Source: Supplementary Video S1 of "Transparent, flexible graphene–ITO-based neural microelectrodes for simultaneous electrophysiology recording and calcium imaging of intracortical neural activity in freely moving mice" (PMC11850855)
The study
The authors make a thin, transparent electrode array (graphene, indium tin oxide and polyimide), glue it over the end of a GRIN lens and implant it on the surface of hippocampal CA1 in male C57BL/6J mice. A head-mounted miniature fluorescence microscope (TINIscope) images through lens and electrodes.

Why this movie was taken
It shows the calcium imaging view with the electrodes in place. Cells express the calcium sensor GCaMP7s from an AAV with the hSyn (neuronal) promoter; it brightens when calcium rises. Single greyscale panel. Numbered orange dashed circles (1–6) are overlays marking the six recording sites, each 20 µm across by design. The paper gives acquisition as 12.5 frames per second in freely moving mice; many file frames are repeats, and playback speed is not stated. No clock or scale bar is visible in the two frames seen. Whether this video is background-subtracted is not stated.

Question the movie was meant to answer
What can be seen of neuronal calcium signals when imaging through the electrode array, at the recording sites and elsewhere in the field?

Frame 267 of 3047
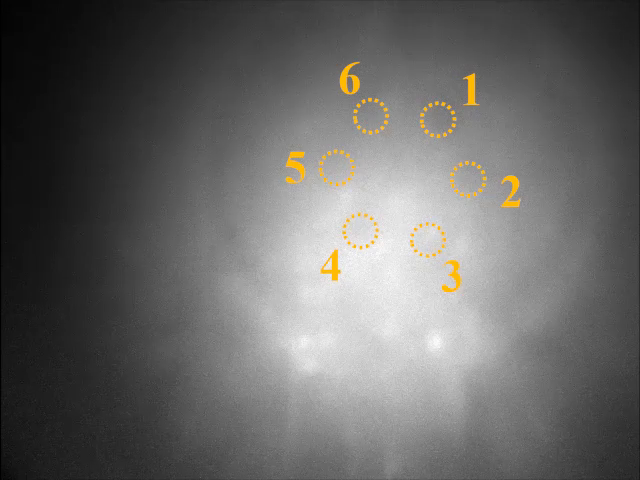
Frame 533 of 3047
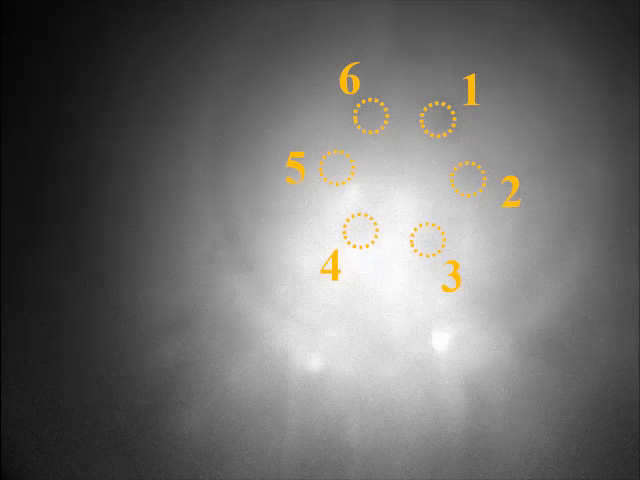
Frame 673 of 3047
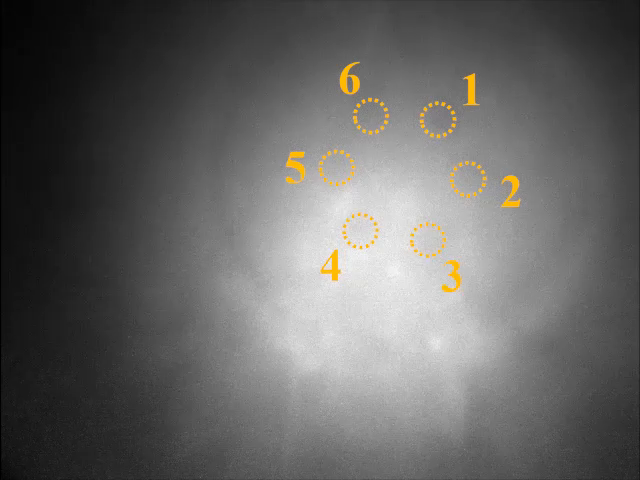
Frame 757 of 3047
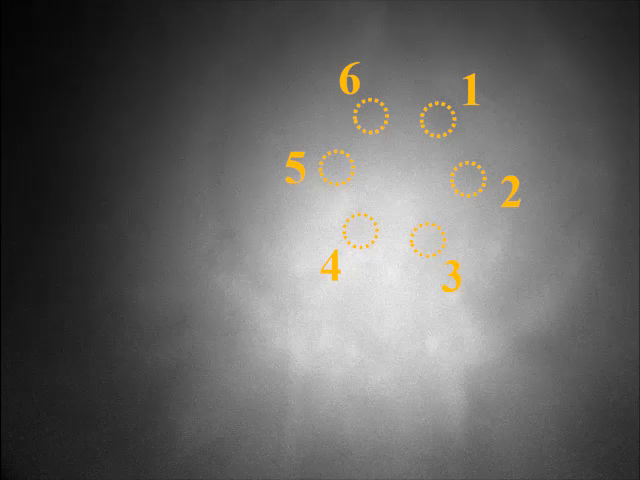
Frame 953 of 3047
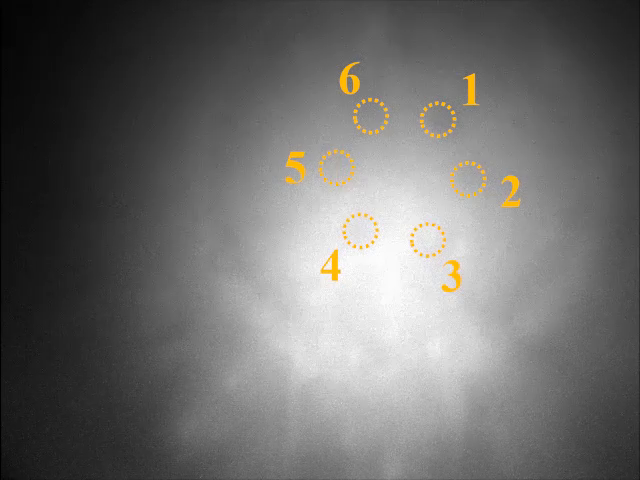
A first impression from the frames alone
A soma-sized transient recurs inside one electrode site, three times. The notes measured a soma-sized brightening inside site 3 peaking near frames 217, 967 and 3001, about 7%, 3.5% and 4% above its surroundings, each fading slowly. It is the only signal resolved wholly inside a site. It is therefore the best candidate for pairing one optically identified neuron with the voltage trace of the electrode covering it. It is faint and not obvious by eye in the contact sheets. That it is one neuron is inference from position.

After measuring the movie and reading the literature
A cell flickers beneath one see-through electrode
At the edge of one of six transparent recording sites a cell-sized spot brightens quickly and fades slowly three times, and a fourth time weakly, as a neuron's calcium signal would; the paper's own summary image already shows a faint cell there, and whether that site recorded its spikes is untested.

Can one neuron be seen to be active beneath a single transparent recording site in mouse CA1? The decisive test of the wider claim, whether site 3's voltage shows spikes when this spot brightens, cannot be run: there is no voltage in the movie, no depth information and no second movie.

What is seen is real. At frames 217-241 a small bright spot is visible by eye in the upper right of ring 3. Against its surroundings it rises about 8% near frame 211, 5% near 955 and 5% near 2995, quickly, then fades slowly. All three claimed events are present, at 9 to 13 robust standard deviations, and a weaker fourth begins near 2311. With a strict mask and background removed, the three footprints correlate at 0.54-0.66 and the fourth at 0.43-0.49; 400 random windows reach at most 0.27. An earlier figure of 0.87-0.90 was too generous.

Some measurements pull the other way. The field is brighter during three of the four events, though not the third strong one. The centres differ by 4-5 pixels. A cell just outside the ring rises with the first two events but not the last two. Site 6 has one weaker event at its rim, and 6.5% of positions elsewhere have steps above 4%, so such signals are common in this field.

Details also need correcting. The centre lies 3-6 µm from the site centre, not 8, and the spot is not wholly inside: in two events its half-height outline crosses the ring.

The simplest account, at about 80%, is one ordinary calcium-indicator-expressing cell beneath the site in projection. Two overlapping cells remain possible. The spot is about 13 µm wide, at the upper end of 27 other transients in the field, so it may be out of focus, but this is not shown.

The paper's Fig. 6d, a maximum projection with the same rings, already shows a faint blob at this place. It is neither contoured nor discussed. The authors say single cells remain identifiable through the electrodes, the sites were built to transmit light, and cells beneath transparent electrodes have been imaged before, including in CA1. What is left over is the time course of one faint cell.

The paper names site 4, not site 3, as the channel with action potentials. A useful follow-up would align site 3's voltage to the four onsets, with the other five channels and random times as controls. As it stands this is a correct but ordinary observation.

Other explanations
1. Two overlapping cells or neurites (about 16%). For: event B is centred about 4 px lower; moderate footprint correlation; wide spot. Against: all four footprints resemble one another far more than random windows do. Not excluded.
2. Scatter from the cell just right of the ring at (243,461) as sole cause (about 2%). For: it steps up with events A (+4.0%) and B (+2.8%). Against: +0.1% and -0.3% at the other two, and the site-3 spot is a separate peak.
3. Haze, saturation or motion (about 1-2%). For: the field brightens in 3 of 4 events. Against: event C occurs without it; larger haze episodes elsewhere in the movie do not produce the spot; shifts are negligible.
4. Overlay or compression artefact (under 1%). Against: identical rings elsewhere do not show it at the same offset except one event at site 6, and the brightening continues beyond the ring.

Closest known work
Nearest: PMC11850855 (source, opened). Same spot visible in Fig. 6d; left over are only its time course (four onsets) and exact position.
PMC9087744 (opened, passages): two-photon imaging of CA1 through a graphene array in acute seizures, putative pyramidal cells under a 50 µm recording site. Same: cells imaged under a transparent site in CA1. Different: two-photon, larger site, seizures.
PMC9424218 (opened, passages): GCaMP6f neurons seen beneath transparent PEDOT:PSS features in cortex; recording and imaging validated separately.
PMC6377407 (opened, passages): calcium activity imaged directly below a transparent array and correlated with its recordings, in cortex with a convulsant drug.
PMC9539726 and PMC10824555: abstracts only (transparent arrays recording action potentials with microscopy; TINIscope).
Ramezani et al. (20 µm sites, spikes and calcium imaging, per the source's Table 2): not found by my searches and not opened.

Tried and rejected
Blips at about 1345 and 1690 in the wide site-3 trace as further events: weaker footprint match (mean 0.58 and 0.33 against 0.87-0.90 by the same measure) and bright stretches with registration failures.
First footprint correlation (0.87-0.90): replaced by the stricter test with a random-window control.
'Out of focus because wider than two other cells': weakened by 27 field transients, 5 of which are as wide.
Right-hand neighbour as sole cause: silent at 2 of 4 events.
'Only signal inside any site': site 6 has slow rim signals near 2100 and 2419 (up to about 5%).
Decay in seconds: playback rate unknown.
Supplementary images: could not be displayed.

